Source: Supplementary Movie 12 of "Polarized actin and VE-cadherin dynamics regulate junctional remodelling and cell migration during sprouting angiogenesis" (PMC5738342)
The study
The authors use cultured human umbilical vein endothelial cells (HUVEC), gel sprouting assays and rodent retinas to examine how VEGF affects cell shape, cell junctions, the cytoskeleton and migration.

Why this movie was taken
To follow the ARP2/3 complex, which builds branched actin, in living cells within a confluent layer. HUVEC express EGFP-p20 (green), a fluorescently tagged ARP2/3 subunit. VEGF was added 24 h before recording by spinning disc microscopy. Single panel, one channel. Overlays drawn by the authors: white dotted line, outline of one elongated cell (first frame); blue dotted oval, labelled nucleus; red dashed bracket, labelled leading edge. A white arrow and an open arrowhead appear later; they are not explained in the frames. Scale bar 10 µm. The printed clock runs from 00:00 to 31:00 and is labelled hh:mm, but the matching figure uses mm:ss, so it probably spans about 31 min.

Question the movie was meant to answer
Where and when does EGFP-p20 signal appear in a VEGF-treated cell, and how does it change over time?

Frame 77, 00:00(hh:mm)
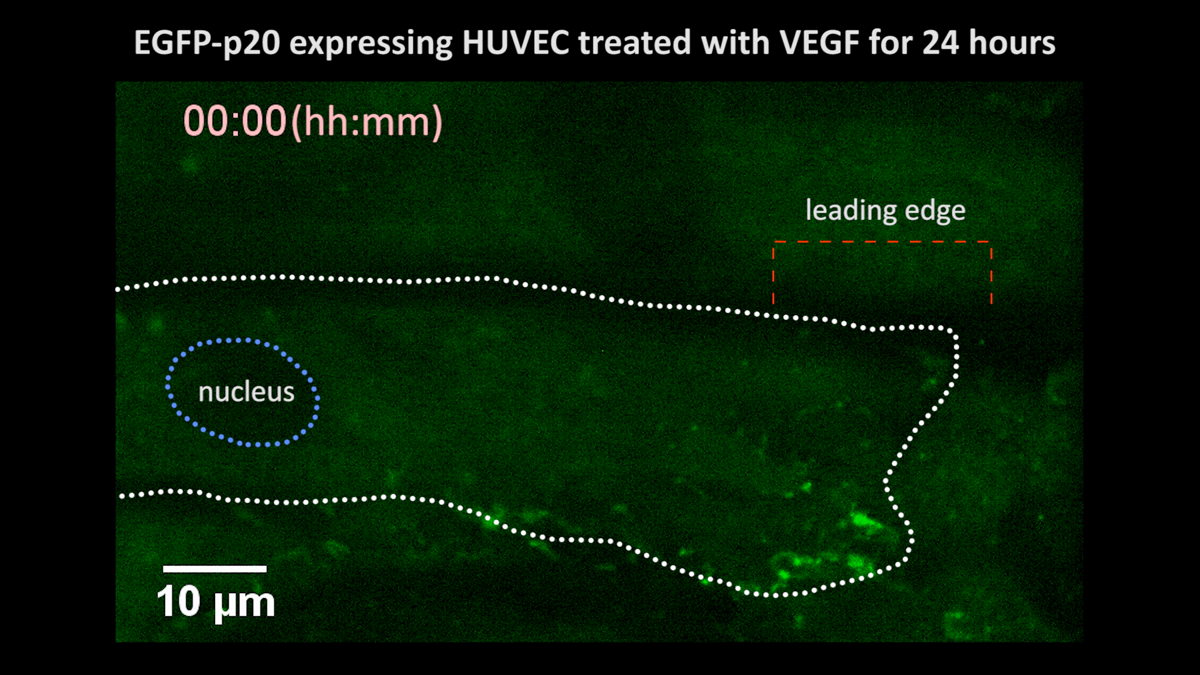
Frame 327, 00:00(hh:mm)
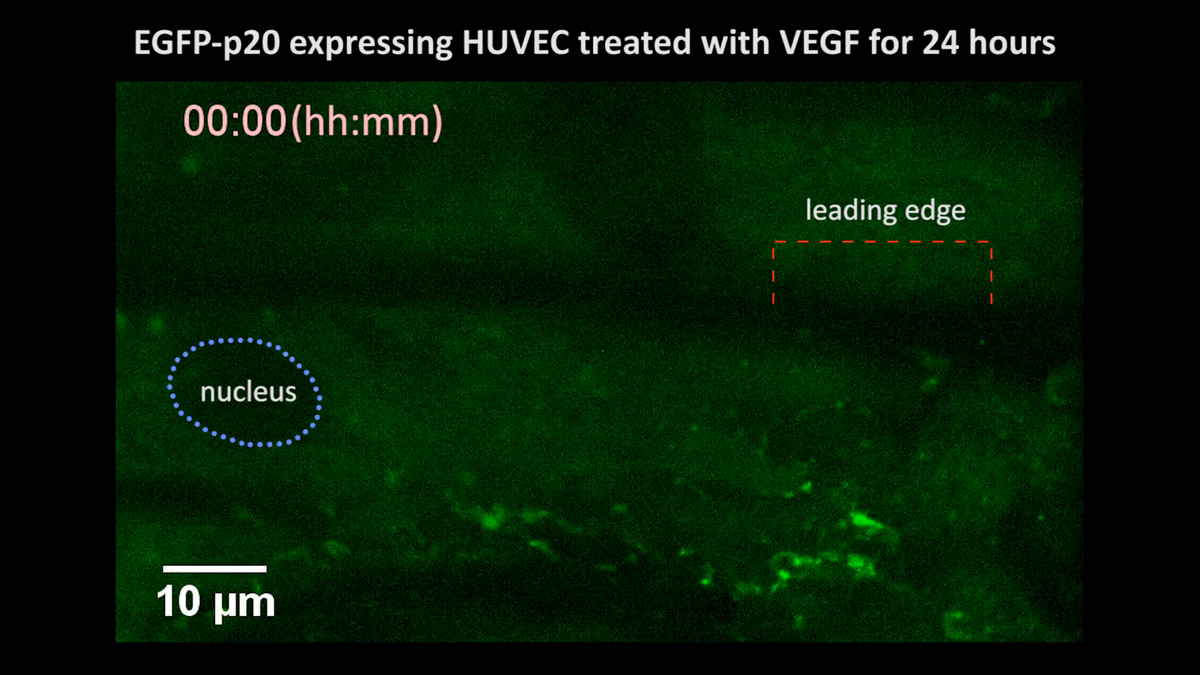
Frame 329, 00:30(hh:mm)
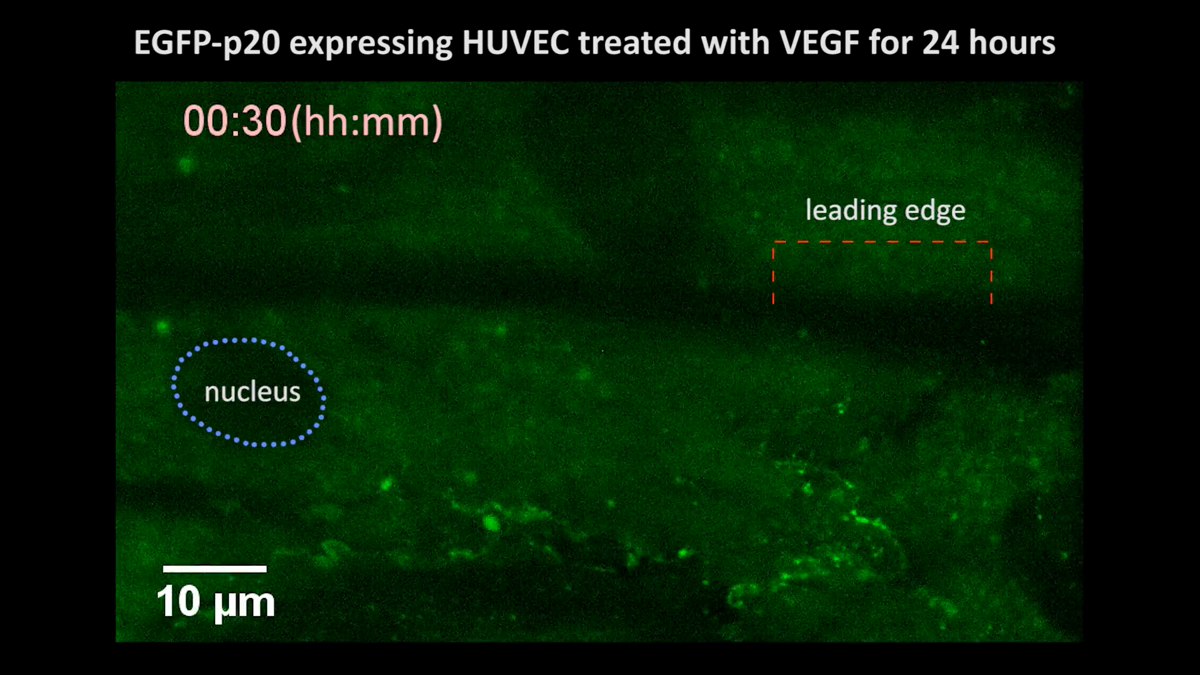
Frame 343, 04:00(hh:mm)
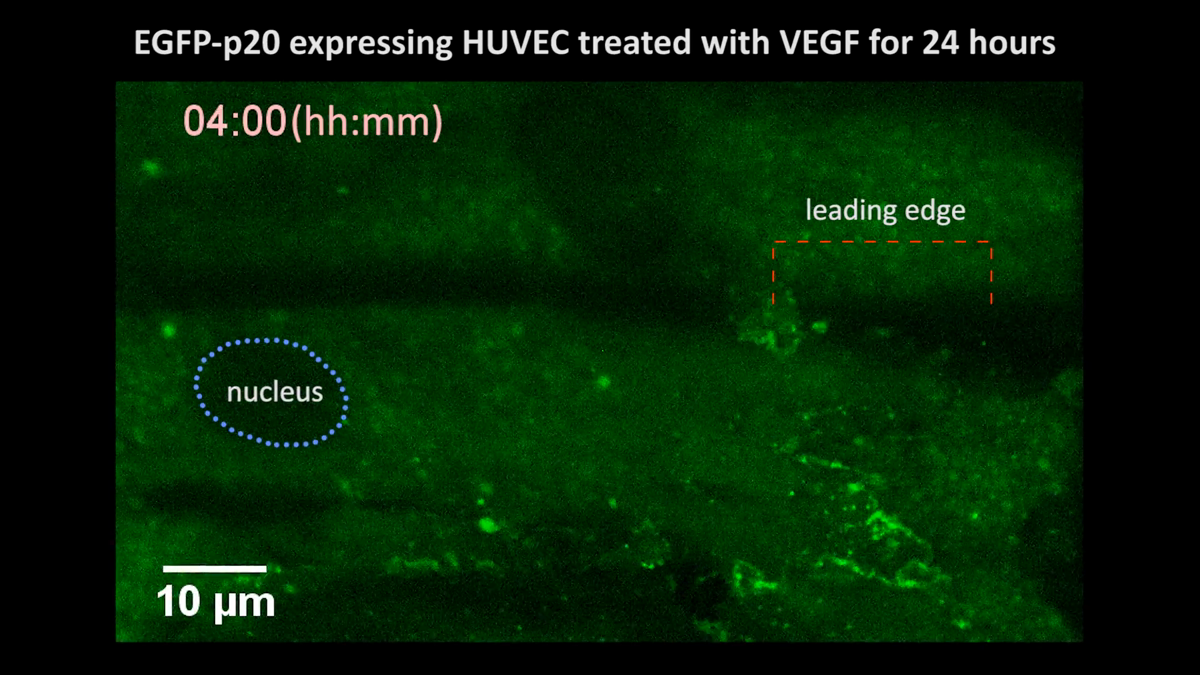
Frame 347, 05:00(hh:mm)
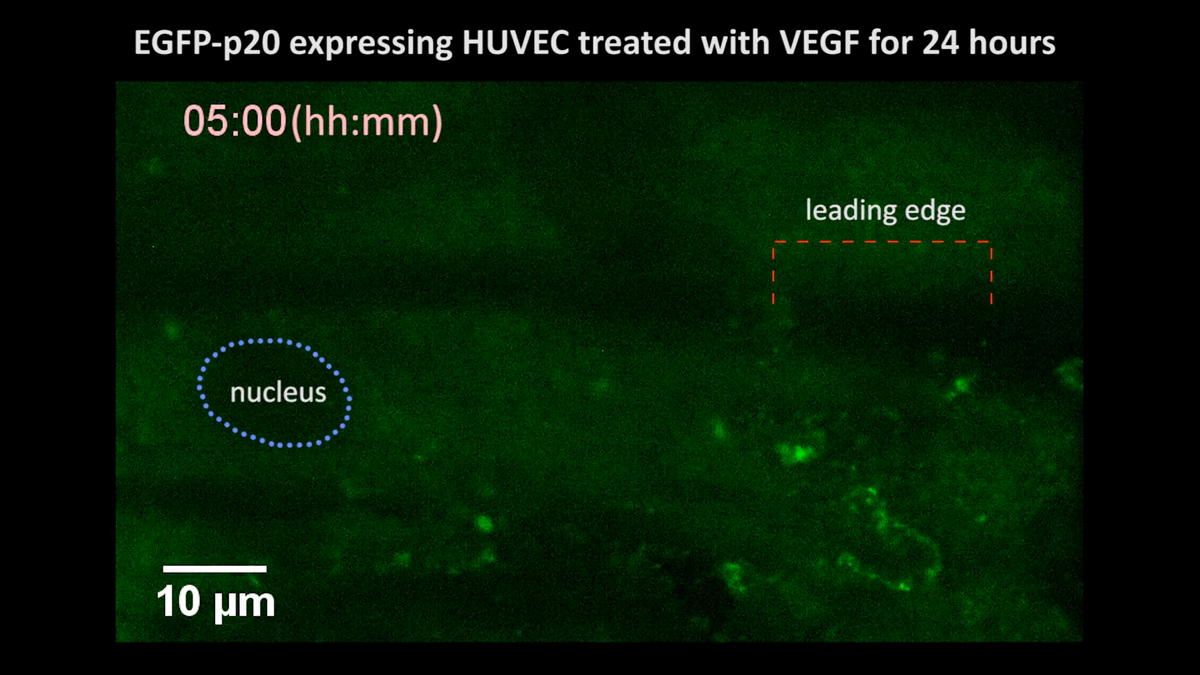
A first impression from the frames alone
The lateral neighbour appears to move backward while the marked cell moves forward, so the two cells shear past each other. Seen: the nucleus oval advances about 12 µm. Over the same period, the large dark nucleus-shaped area in the opposite-side neighbour ends roughly 8-10 µm farther toward the marked cell's rear than at 00:00. My summary said only that this neighbour did not move forward. Stage drift cannot move two cells in opposite directions. Inference: the shared lateral junction slides by up to about 20 µm in 31 min (if the clock is mm:ss) while the layer stays together, so adhesions there must remodel. Lateral bursts could serve this sliding as well as forward migration. Antiparallel streaming is known in elongated confluent cells, but its link to ARP2/3 bursts is not explained by the background.

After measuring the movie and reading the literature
Neighbouring vessel-lining cells move in opposite directions
In one pair of side-by-side vessel-lining cells treated with a growth factor, the nuclei really do travel about 12 and 8 micrometres in opposite directions in half an hour, but such movement is already known, and the border between them shows fewer of the actin-building bursts than the same cell's other flank.

What could not be tested comes first. The movie has no junction or membrane label, so sliding of a shared junction cannot be shown. No clear second case was found in five other movies (only Movie 5 was measured, inconclusively). The suggested link to ARP2/3 bursts came out against on this border.

What is seen, in one pair of cells, is opposite movement. The marked cell's nucleus advances 11.8 µm; the authors' oval follows a real dark nucleus. Across the upper border, a dark oval as dim as the labelled nucleus keeps its shape and moves 8.4 µm the other way, fastest in the first 15 minutes. A speck in the same field stays put, so stage drift is excluded. The first reader's numbers are about right.

The step from nuclei to border is weaker. The two nuclear displacements add up to 20 µm, but texture in strips beside the border gives 5-11 µm of relative movement, opposite in sign at all five positions and three time lags. Motion fades toward the ends of both cells, and the upper corner of the marked cell's front recedes about 7 µm while part of the lower front advances. Some of the displacement is probably the nucleus and cell body moving inside a slower outline (inference). A dim strip lies between the cells until about 27-31 min; it may be thin margins or a third, weakly expressing cell.

Burst signal on this border is lower than on the opposite flank: 4-16 fold by excess over each pixel's own median, and 57-139 fold by a threshold that disfavours a dim strip. Most came after 20 min, when the neighbour had already slowed. This argues against a simple coupling here, in one border; it does not exclude a role for lateral bursts.

In Movie 11 one elongated cell slides past neighbours without clear counter-movement.

The source paper already states that small lateral JAIL allow relative movement of adjacent cells, and Fig. 10 draws it. Fig. 7f-g marks only the forward cell. The group's review cites the paper for cells that migrate in opposite directions, and HUVEC on grooves form antiparallel streams with high border shear. Zebrafish junctional lamellipodia let endothelial cells move over each other.

The observation is real, its general reading is known, and what remains new is one pair's numbers.

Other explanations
1) Nuclear translocation or internal flow inside outlines that stay put, as a substantial contributor over 31 min: about 40% (can coexist with the best explanation). For: motion peaks at nuclei and fades at the ends; upper front corner recedes. Against: near-border texture also moves oppositely; part of the lower front advances.
2) Stage drift or overlay illusion: under 1%.
3) The dark area is a thin zone, not a nucleus: about 5%. Against: oval shape kept, grey level 31.8 vs 31.4 in the labelled nucleus, nearby texture co-moves. No nuclear stain.
4) A third, dim cell lies between the two, so the shear is spread over two borders: about 45%. For: continuous dim strip joined to the dark wedge at right. Against: may be thin overlapping margins. Not decidable here.

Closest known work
Nearest: PMC9120158 (opened by keyword passages). HUVEC monolayers on microgrooves form antiparallel streams with high shear at stream borders and intact junctions. Differs: grooves, many-cell streams, flat controls did not stream, no p20 imaging in the passages read.
PMC7815704 (opened by passages): the group's review says some cells "even migrate in opposite directions", citing the source paper, and that lateral JAIL allow relative displacement. Same idea; no measurement of this pair in the passages read.
PMC6119192 (opened by passages): junction-based lamellipodia let zebrafish endothelial cells move over each other; relative nuclear speed measured. Differs: in vivo, no antiparallel pair in a flat layer.
PMC5738342 (source, opened).
Left as new: only numbers for one pair, and a low burst signal on one border.

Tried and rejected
Drift (rejected). Tracking on blocks containing drawn text and the oval redone on text-free strips and at three lags; single-strip totals vary by lag (for example +54, +24, +26 px at x 415). Burst counts that included the oval redone on clean regions; because that threshold disfavours the dim strip, redone as excess over each pixel's median, which shrank the difference from 57-139 fold to 4-16 fold. At the lowest threshold the late rise (20-31 min) may partly be cytoplasm moving into the strip. Movie 5 flow did not separate VEGF from PBS and is not used as evidence, though a synthetic shear was recovered at 92%. Shear on the lower flank could not be measured: the scale bar covers part of that neighbour and bursts dominate the rest.

